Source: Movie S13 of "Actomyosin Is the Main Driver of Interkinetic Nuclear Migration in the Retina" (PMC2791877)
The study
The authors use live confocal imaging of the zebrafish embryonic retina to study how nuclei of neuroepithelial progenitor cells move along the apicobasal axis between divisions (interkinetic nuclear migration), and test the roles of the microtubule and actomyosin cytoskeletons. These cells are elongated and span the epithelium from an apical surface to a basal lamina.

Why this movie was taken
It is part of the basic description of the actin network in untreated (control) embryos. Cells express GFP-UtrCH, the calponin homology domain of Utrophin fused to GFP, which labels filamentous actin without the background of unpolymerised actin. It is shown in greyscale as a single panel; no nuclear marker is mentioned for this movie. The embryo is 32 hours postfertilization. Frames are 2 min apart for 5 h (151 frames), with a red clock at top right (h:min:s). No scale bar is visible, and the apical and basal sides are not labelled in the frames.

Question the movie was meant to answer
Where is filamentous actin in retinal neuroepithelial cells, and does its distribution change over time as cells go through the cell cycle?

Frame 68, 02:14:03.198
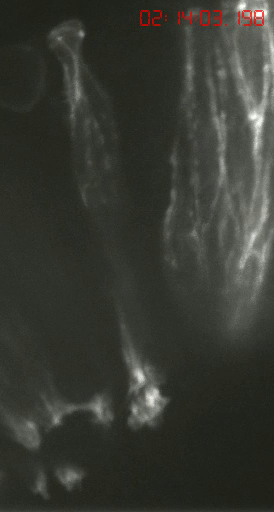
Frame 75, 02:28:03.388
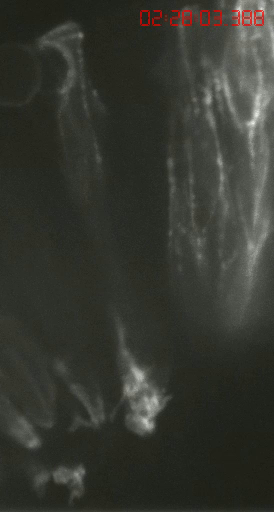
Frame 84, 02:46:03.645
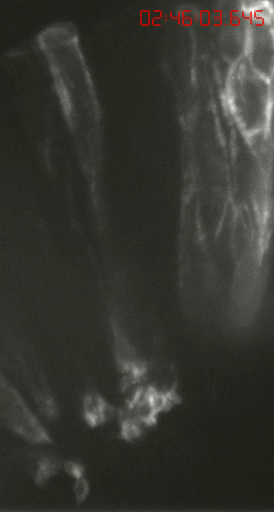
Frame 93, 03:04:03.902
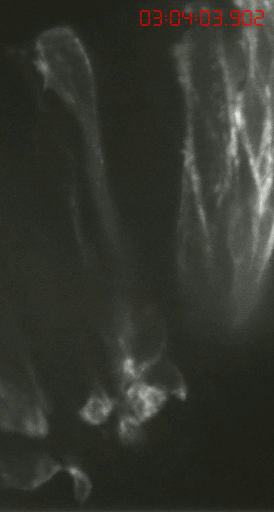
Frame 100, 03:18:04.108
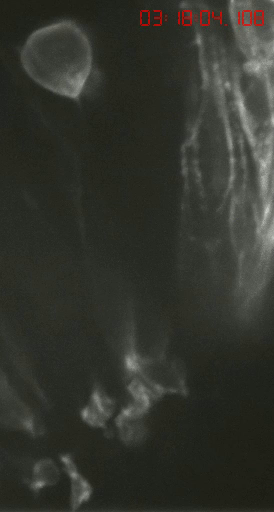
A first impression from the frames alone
A brief F-actin flash marks the basal taper just before the cell body swells apically. Seen: a spot at the tip of the broad region is weak at 02:40, brightest in the cell at 02:42, a streak at 02:44 and mostly gone at 02:46. At 02:50 the cell is already tapering toward an apical club. Inference: this fits a short contractile pulse behind the nucleus at the start of the apical movement, rather than a standing actin cap. It is one event in one cell. A narrow neck crossing focus could produce it.

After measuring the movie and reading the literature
Actin spot where a pre-division cell narrows
In one zebrafish retinal cell about to divide, a bright actin spot appeared for about four minutes in the closing neck behind the cell body, during rather than before the rapid narrowing, and in only one of the two rapid narrowings seen, so whether it pushes, follows or merely marks the movement is unknown.

The untested part comes first. This is one event in one cell, seen in one of two rapid retractions, without membrane, nuclear or myosin marker. Contraction and cause cannot be decided here.

Before a retinal progenitor divides, its nucleus moves to the apical surface and the cell behind it thins to a process. In the one well-isolated cell of Movie S13 an F-actin spot appears at the basal end of the broad region at 02:42, becomes a streak at 02:44 and has almost gone by 02:46-02:48. It is real: the smoothed peak goes 63, 108, 81, 62 in frames 81-84, with no drift, duplicate frame, saturation or field-wide focus change.

The reading as a pulse that starts the movement fails on timing. The basal limit of the broad region waits near y=200, then retracts; 61-84% of that retraction is done when the spot peaks, and more movement precedes it than follows it. The spot does fall within the fastest 2-7% of frames, so it accompanies rapid narrowing. But the earlier retraction, frames 61-68, has no comparable spot, and spot strength does not predict later apical movement.

Geometry explains part of the brightening. From frame 80 to 82 the profile narrows 3.8-fold while the peak rises 3.7-fold. My check of this went partly against me: from frame 81 to 82, signal summed across the cell rises in 36 of 36 measurement settings, median 1.84-fold. With the widest window the rise over the earlier mean is 1.18-1.81-fold, and frames 88-92 reach similar sums without a spot. Some signal was therefore added locally, by true F-actin gain or by a thin neck entering focus; these data cannot separate the two.

Puncta of similar absolute strength occur in the same cell in interphase. This one differs in being isolated and the strongest at the taper before frame 95.

The nearest known work is the source paper. It reports F-actin accumulations and activated myosin basal to the nucleus, and loss of rapid apical migration when myosin is inhibited. Its panels of this same cell begin after the flash. Movies S14 and S15 show persistent accumulations, which support basal actomyosin but not a flash. Two relevant later zebrafish papers could not be found in the open set, so novelty is not established.

I conclude that the spot is a genuine single event during neck closure, probably cortex concentrated by narrowing plus some added signal. A membrane reference and myosin reporter at 10-20 s intervals, in 3D and in many cells, would decide.

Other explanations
1. Short actomyosin contraction behind the nucleus. For: right place; within the fastest 2-7% of frames; summed signal rises beyond narrowing; the paper shows activated myosin at basal actin sites. Against: narrowing starts 4-6 min before the peak and most of the retraction precedes it; the frames 61-68 retraction has no comparable spot (13 or less against 35); spot strength does not predict apical movement over the next three frames (rho +0.27, frames 3-95; +0.37, frames 61-95; opposite sign to that expected, frames not independent). No myosin marker. About 0.25. As a trigger of the step it is disfavoured.
2. Thin neck passing through focus. For: summed neck signal swings 149-483 within minutes; a neighbouring thin process becomes visible from about frames 82-86. Against: no global focus change. About 0.2.
3. Cortical actin flicker unrelated to movement. For: transient puncta of similar absolute strength in frames 6, 12, 34, 43, 62. Against: those sit in bright textured cortex; this one is isolated and the strongest at the taper before frame 95. About 0.1.
4. Compression, drift or duplicate frame: practically excluded. Under 0.05.

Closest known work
Nearest, opened: PMC2791877 (source). Same: actin and activated myosin basal to apically moving nuclei. Differs: persistent accumulations. Left as new: one roughly 4-min brightening in the closing neck during one retraction.
PMC10609122 (opened, passages): reviews actomyosin as the force for basal-to-apical movement in short epithelia and measures blebbistatin effects in chick; no flash in the passages read.
PMC11659106 (opened, passages): mouse apical nucleokinesis, cites actomyosin pushing/squeezing; no flash in the passages read.
PMC7043108 (not opened, abstract): review of pulsed actomyosin contractions.
Leung 2011 and Yanakieva 2019, cited in a check, were not returned by searches and remain unchecked, so novelty is not established.

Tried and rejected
Compression, duplicates, drift, whole-field focus change, saturation: do not explain the spot. My first claim that narrowing explains most of the brightening rested on one measuring window; across 36 settings it did not fully hold for frames 81-82, so I narrowed it. Predictive link from spot strength to later apical movement: none in the expected direction. Same event in the frames 61-68 retraction: absent. Taper tracking is noisy before about frame 63 because the basal part is faint. Other cells in this movie overlap or are too faint to score. S15 dot counts may include drawn arrows, so only persistence is used.

